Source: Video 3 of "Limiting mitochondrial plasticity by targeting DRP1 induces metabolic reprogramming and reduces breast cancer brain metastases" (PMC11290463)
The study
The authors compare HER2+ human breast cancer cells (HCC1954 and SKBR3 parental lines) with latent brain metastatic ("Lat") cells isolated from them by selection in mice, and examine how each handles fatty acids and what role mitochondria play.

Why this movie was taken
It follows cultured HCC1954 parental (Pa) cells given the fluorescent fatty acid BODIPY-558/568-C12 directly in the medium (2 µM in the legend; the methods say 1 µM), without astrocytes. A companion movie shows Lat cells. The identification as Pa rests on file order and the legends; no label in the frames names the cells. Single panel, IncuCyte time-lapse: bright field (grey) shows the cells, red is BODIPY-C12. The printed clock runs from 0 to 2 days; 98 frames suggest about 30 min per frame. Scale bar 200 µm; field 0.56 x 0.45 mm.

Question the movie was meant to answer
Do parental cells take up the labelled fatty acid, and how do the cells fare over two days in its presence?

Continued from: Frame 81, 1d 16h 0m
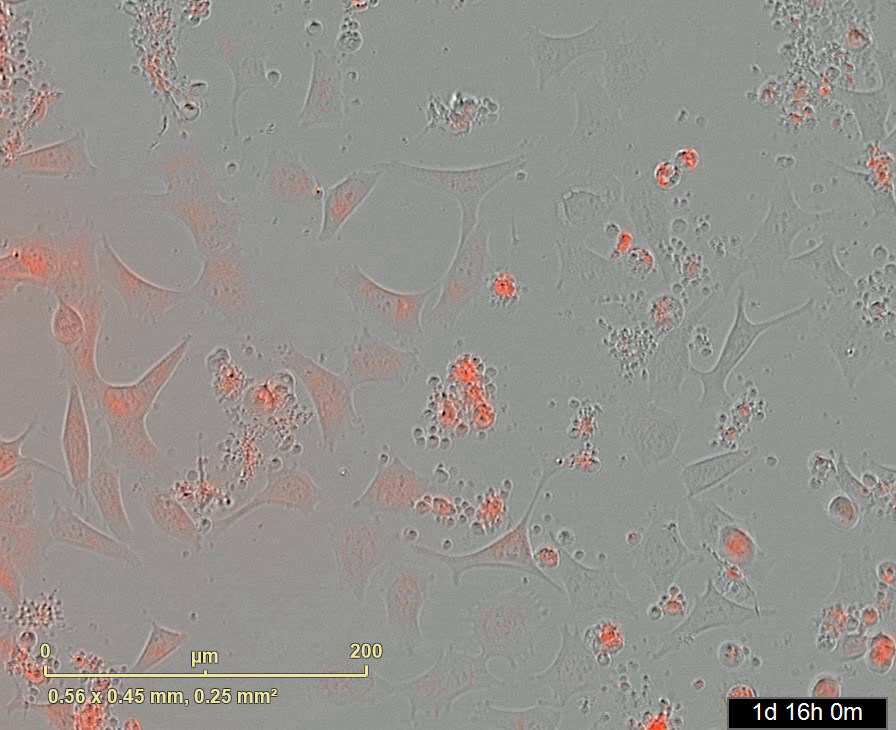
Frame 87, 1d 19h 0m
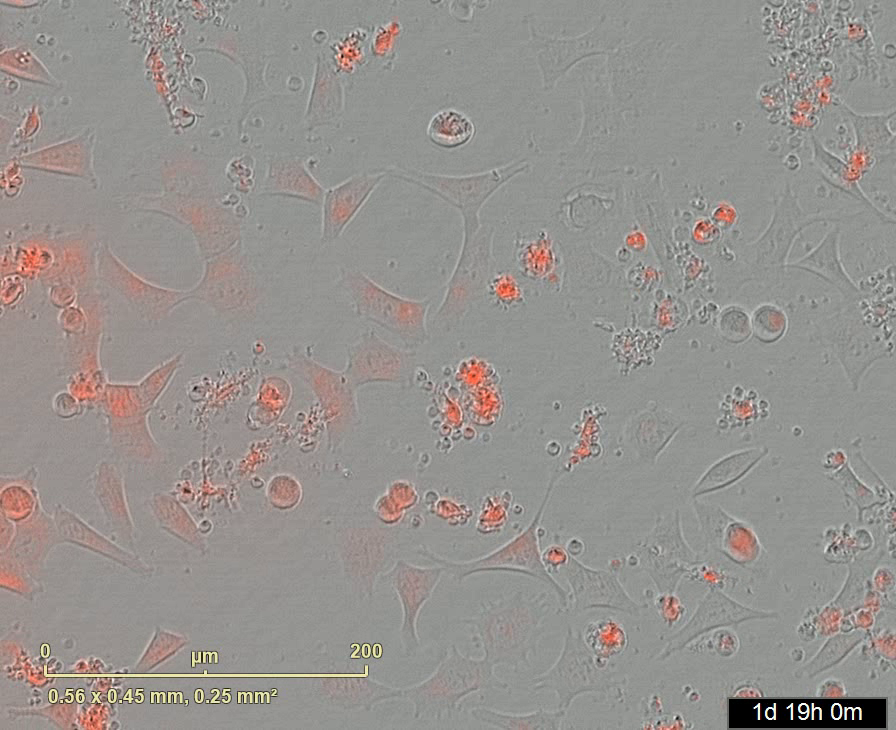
Flat survivors round up in a fresh burst, so losses have not simply run their course. Two labelled cells in the central group and a faint one beside the Y-shaped cell become smooth spheres by 40.5 h. One central cell stays round about 2.5 h and is a touching pair at 43 h, probably dividing, slightly slower than early divisions; the other remains single. The Y-shaped cell rounds next to the faint sphere by 43 h; both are full-sized, so they are probably neighbours, not daughters.

The main-island oval cell also resolves: a smooth sphere through 42.5 h, it is two joined round cells at 43 h, so its rounding was mitotic and took about 3 h rather than being stress retraction.

Division still does not guarantee survival. A pale cell near the field's right edge, round since 36 h, lengthens by 41 h and is a pair by 41.5 h, a mitosis of about 5 h, and both halves are granular and blebbed by 43 h. In the main island, a strongly labelled cell fragments by 41.5 h, and the long spindle cell with the restless margin vanishes after 42.5 h as beads appear nearby, probably another direct death.

The spiky remnant balloons into a clear-rimmed sphere, consistent with secondary necrosis. BODIPY-C12 brightens with rounding, probably because of thickness.

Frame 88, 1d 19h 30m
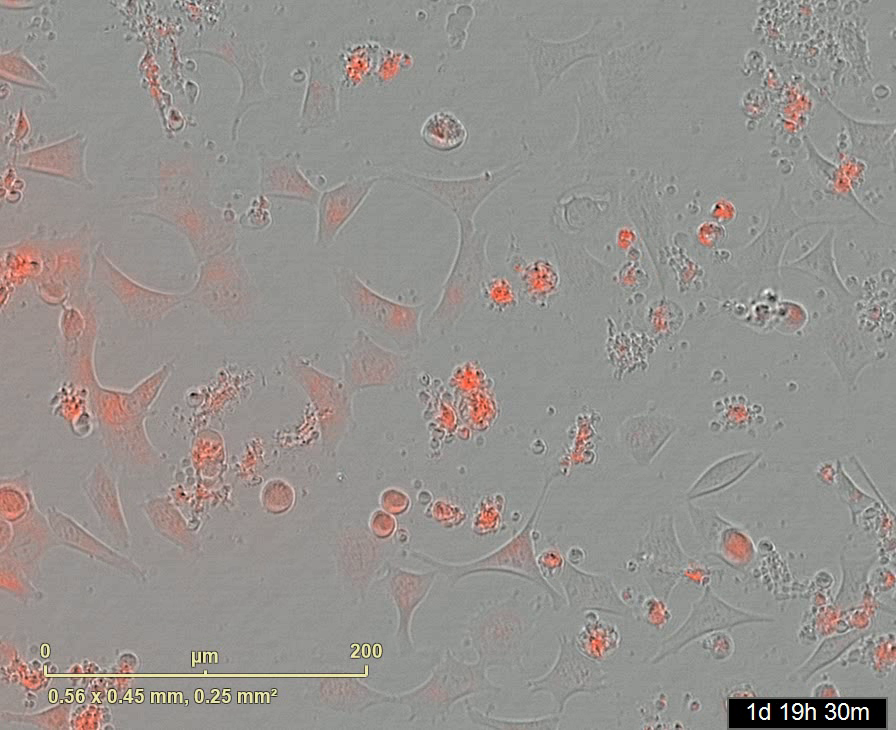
Division and death continue side by side. In the central group, the touching pair resolves into two smooth, separate spheres of similar size. This strengthens the reading of division, with cytokinesis probably near completion, and neither cell has begun to re-spread. The neighbouring sphere, round since about 40.5 h, is still single, so its delay is lengthening.

The two new cells of the main island get further: both have begun to lengthen and settle back along the island's narrow strip, still joined by a thin bridge, as daughters do when cortical tension falls and adhesions rebuild. Mitotic exit therefore still works in part of the culture.

Of the two full-sized spheres near the Y-shaped cell's old site, one collapses within this half hour into dark, raised blebs, while its partner stays smooth but slightly oval. That fits abrupt, ROCK-driven apoptotic blebbing. The pair has shifted, so I can't be sure which cell died.

The rimmed corpse and fragments below the central gap move as loose debris. Flat survivors keep diffuse or perinuclear BODIPY-C12, without clear droplets, and all four probable daughters carry it, so the label passes on at division.

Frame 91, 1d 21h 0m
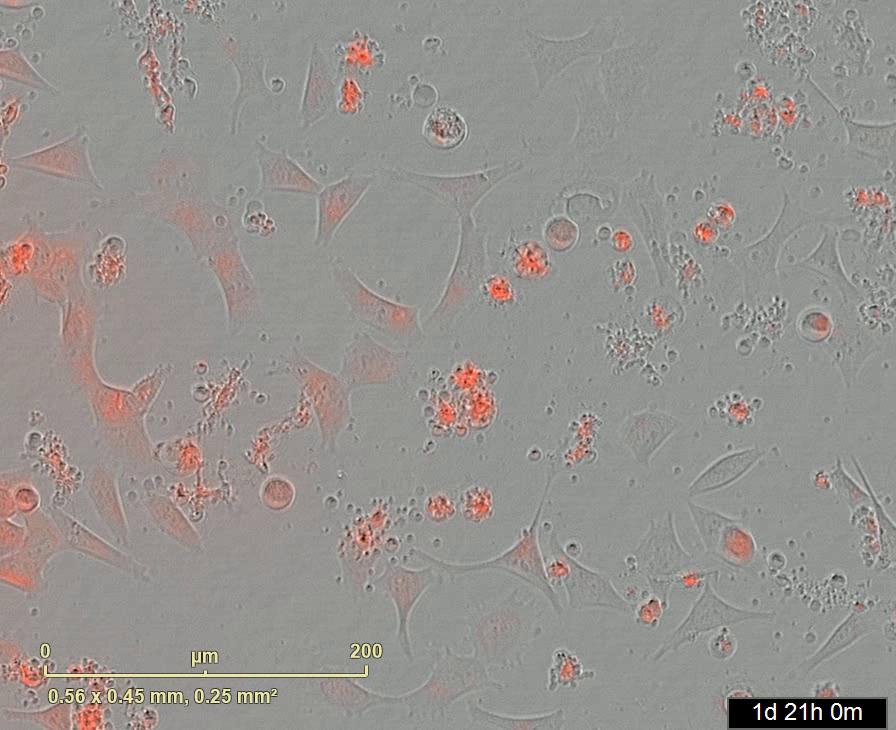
Division now gives opposite outcomes in neighbouring groups. The two separated daughters in the central group, both smooth at 43.5 h, are blebbing by 44 h and scattered into beads by 45 h. Their near-synchronous deaths suggest damage or death signalling inherited from the mother, though shared local stress is possible. The main-island daughters instead flatten and lengthen, still joined at a thin bridge, and look re-spread by 45 h. The single central sphere has now stayed round and undivided for about 4.5 h, supporting a stall.

In the main island a flat, concave cell contracts into a beaded body by 44 h, another direct death without a smooth round phase. Its neighbour lengthens into the gap, probably because tension between them was released. A sphere at that island's outer edge becomes a smaller pair by 44.5 h, probably dividing, and a new undivided sphere appears beside a pale cell.

The sphere near the Y-shaped cell's old site separates from its beaded partner and gains a clear rim around an off-centre BODIPY-C12-labelled core. Membrane ballooning is likely, so it may be dying by swelling. Remaining flat cells keep diffuse or perinuclear probe.

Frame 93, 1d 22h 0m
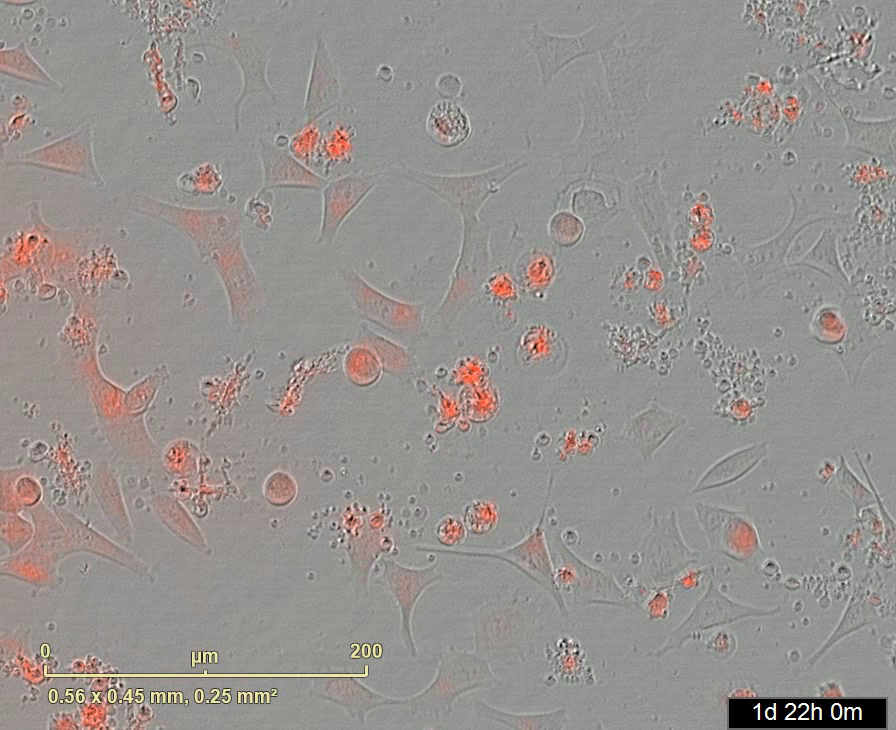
Another flat cell in the central group lets go and rounds up, so the survivors are still being drawn into this state. It is spread at 45 h, compact by 45.5 h and a smooth sphere against its neighbour by 46 h, its BODIPY-C12 brighter probably because it is thicker. This could be mitotic entry or stress rounding. No new division is clear, and the older spheres, including the central one now round for about 5.5 h, remain single.

Re-spreading after division does not save the main-island daughters. Both are flattened along the narrow strip at 45 h; the lower one wrinkles by 45.5 h, and both are blebbed bodies at their own sites by 46 h, only about 3 h after they separated. Two sisters dying together once more points to something inherited or shared. Another death probably comes directly from the flat state: a faint cell above the main island is lost between 45.5 and 46 h as a labelled, beaded corpse appears beside its site, although drift could have brought it there. The cell below now sends a process toward the vacated space.

Several corpses, including an adjoining labelled pair, change from knobbly to smooth-rimmed, suggesting membrane swelling in secondary necrosis. One with a wide clear halo drifts freely. Other flat cells keep diffuse or perinuclear probe.

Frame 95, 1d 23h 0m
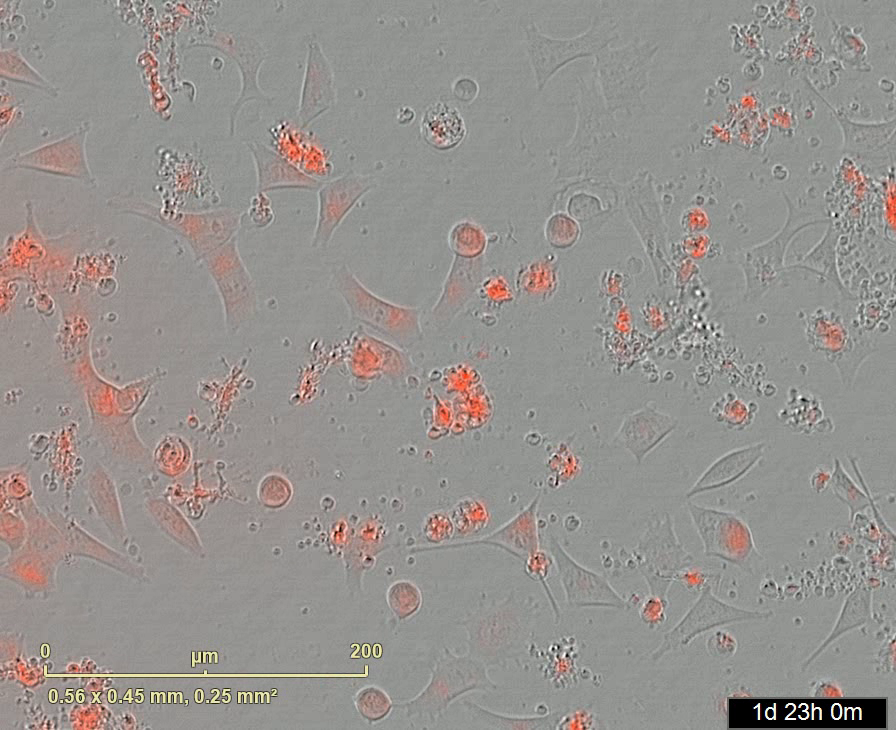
Flat survivors are rounding in another burst, so cells are still losing their spread shape near 47 h. In the central group, the broad upper cell lets go by 46.5 h and becomes a smooth sphere, leaving the cell below it spread. Two more, one below the central group and one near the lower edge, round between 46.5 and 47 h. Mitotic entry or stress retraction fits; none has divided yet.

Older spheres fare poorly. The one near the field's right side becomes two-lobed by 46.5 h, then granular and blebbed by 47 h, possibly an abortive division or simply early blebbing. Another, resting against a flat neighbour in the central group, abruptly loses its smooth outline without visible division. It may be starting to bleb or flattening back (mitotic slippage would be one route). The isolated sphere between the groups stays whole and undivided.

BODIPY-C12 again looks stronger in newly rounded cells, as thickness predicts, while the remaining flat cells keep diffuse label.

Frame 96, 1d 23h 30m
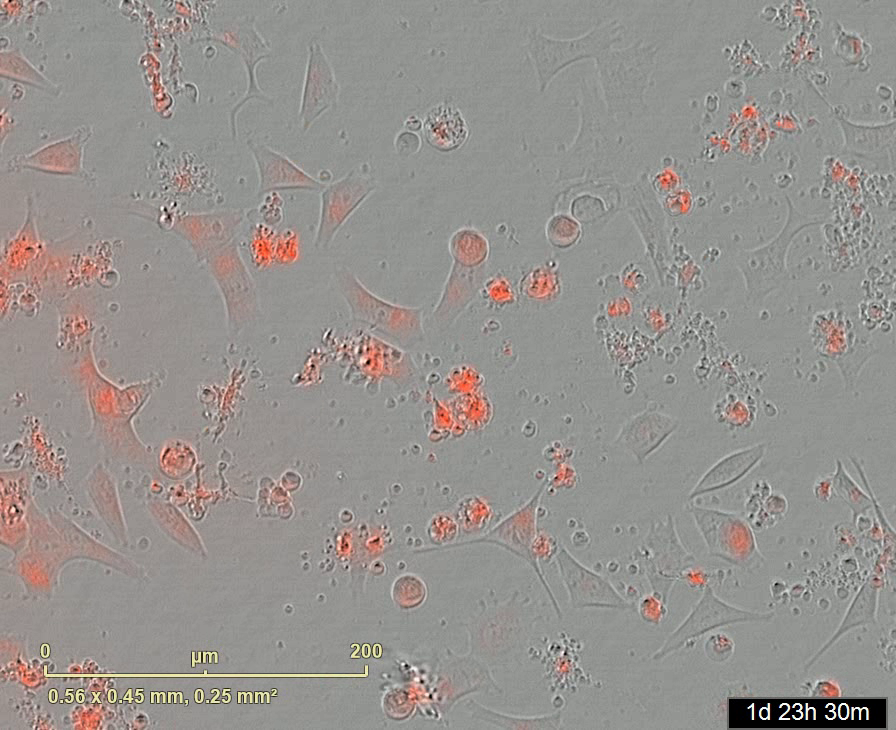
Three open fates now resolve toward death. The isolated sphere between the groups, whole at 47 h after about 6.5 h of rounding, is a rosette of weakly labelled vesicles at the same spot without a visible division, so its long wait ended in apoptotic blebbing. In the central group, the cell that had lost its smooth outline is now covered in beads, which favours early blebbing over slippage back into interphase. At the outer edge of the main island, the pair that had separated by 44.5 h is now beaded in both halves, another probable sister pair lost together.

The three spheres that formed near 47 h remain single, too soon to call arrested. The one by the lower edge now sits against a dark, labelled cluster over part of its flat neighbour; that could be a new direct death or debris settling there.

A heavily labelled corpse pair floats off its underlying cell, leaving that cell flat and intact: its label was lying on top, not taken up. Other flat survivors keep diffuse or perinuclear BODIPY-C12.

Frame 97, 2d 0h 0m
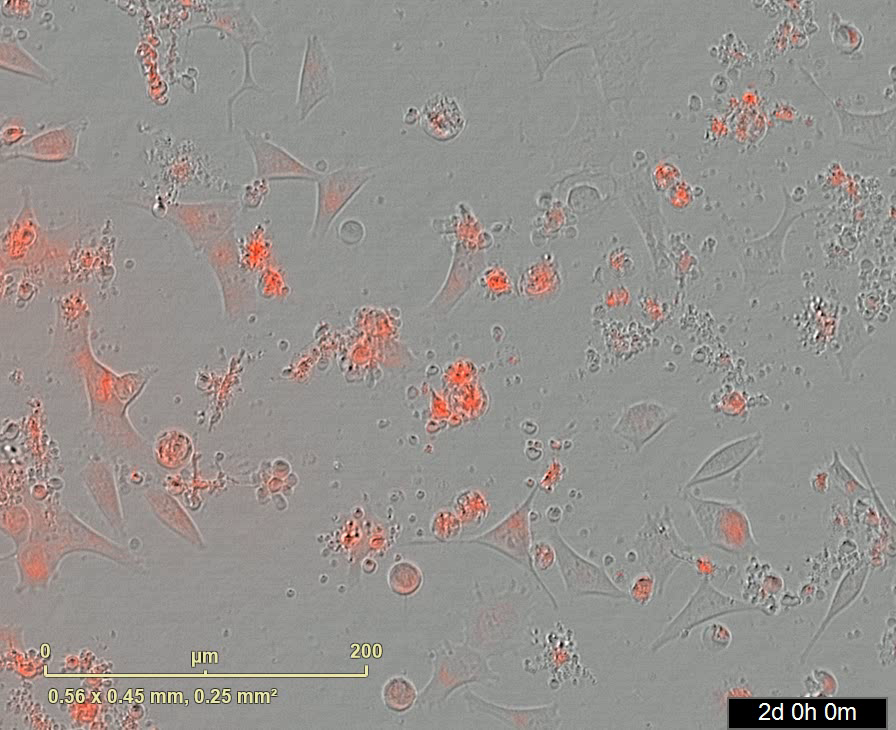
The culture ends the two days still losing cells by both routes. In the central group, the sphere that rounded by 46.5 h is now a blebbed cluster on its still-spread neighbour, with no visible division. About 1.5 h of rounding is short for a prolonged mitotic arrest, so stress rounding before apoptosis is a good alternative here. The sphere beside a pale cell also breaks into vesicles. A flat, concave cell nearby vanishes as a labelled beaded body appears at its site, another probable direct death; it had carried a bright perinuclear patch of BODIPY-C12.

The spheres below the central group and at the lower edge remain single. The dark cluster at the lower edge is gone and the flat neighbour is intact, so it was debris, not a new death.

The remaining flat cells hold diffuse BODIPY-C12, and some a perinuclear patch clearly brighter than on the first day, without resolvable droplets. Parental cells therefore appear to acquire the fatty acid without astrocytes and keep accumulating it while alive, and many then die, but without an unlabelled control the movie cannot blame the lipid.

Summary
These presumably parental HCC1954 cells acquire BODIPY-C12 from the medium, then lose many of their number over two days. The cells spread within about an hour, and label rises above background by 1–2 h, at first diffuse. It keeps rising in cells that stay flat and gathers beside the nucleus, roughly doubling between 24 and 46 h in two survivors that could be followed. This fits incorporation into ER and other membranes, perhaps with storage; separate droplets are not resolved.

Until about 12 h, cells migrate, divide in 0.5–1.5 h and re-spread. From about 13.5 h, cells round up and stay round, about a dozen by 18 h. By 24 h many have collapsed into beads, probably by caspase- and ROCK-driven apoptosis. Waits before collapse reach about 8 h. Other cells divide late, after roughly 2.5–5 h of rounding, and most resulting pairs die; two main-island pairs formed near 18.5 and 20 h do re-spread.

Attached cells also die with little or no rounding, first at 16–16.5 h and repeatedly from 27–28 h, so stalled mitosis cannot explain every loss. Further rounding bursts come near 40–43 h and 46–47 h. Corpses persist, probably for want of professional phagocytes, and some swell as in secondary necrosis. At 48 h a reduced, labelled population remains attached.

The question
The movie answers it partly. Uptake is well supported as accumulation: cell-associated label rises early and continues to rise in living flat cells while the background does not, without astrocytes to deliver it. Uneven background prevents comparison across the culture, surface binding is not excluded, and bright spheres and corpses mainly reflect thickness and compaction.

The fate of the cells is clear as description: mostly healthy at 0 h, widespread rounding and fragments at 24 h, more corpses and fewer flat cells by 48 h, with some survivors. The cause is not shown. Weakly labelled cells also die, and unlabelled, vehicle and unilluminated controls are missing. The companion film, presumably Lat cells under the same conditions, also shows persistent spheres and pairs from about 12–18 h, so the rounding is not special to parental cells; rough, debris-like texture covers about 13% of that field at 48 h against about 22% here. That fits better Lat survival, but it is one field each, with different starting density.

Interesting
First, the shift from quick divisions before 12 h to persistent rounding after 13.5 h suggests delayed mitotic progression, from lipid stress, phototoxicity or culture conditions. One slow sphere shows a bar like a metaphase plate from about 25.5 h and splits across it by 28 h, so I am fairly confident that some stalls are mitotic. In cells arrested by antimitotic drugs, death and slippage compete (PMC3006339), and strong light alone prolongs mitosis in human cells (PMC10620154). H2B and caspase reporters, with dose and light controls, would test it; an MPS1 inhibitor would show whether the spindle checkpoint holds the cells.

Second, probable sisters die almost together. In at least five pairs that separated from about 28 h on, both cells fragment within about half an hour of each other, including one pair that had re-spread before both died by 46 h. Time to death is also strongly correlated between sister leukaemia cells given vincristine (PMC6303304). They may inherit damage or death signals, but shared local stress is possible. Lineage tracking with γH2AX and caspase reporters, comparing sisters with unrelated neighbours, would test it.

Third, the intense oval labelled region in one flat cell toward the sparse lower edge has a traceable origin. A pair that separated by 23 h merged into one round body by 26 h, lay over a flat cell, blebbed at 33 h and flattened into the oval by 37 h, still there at 48 h. So it is not simply ER or stored lipid of that cell. A failed cytokinesis that re-spread as a binucleate cell, or a body engulfed by its neighbour, would both fit. Confocal z-stacks with membrane, nuclear and LAMP1 markers would distinguish them.

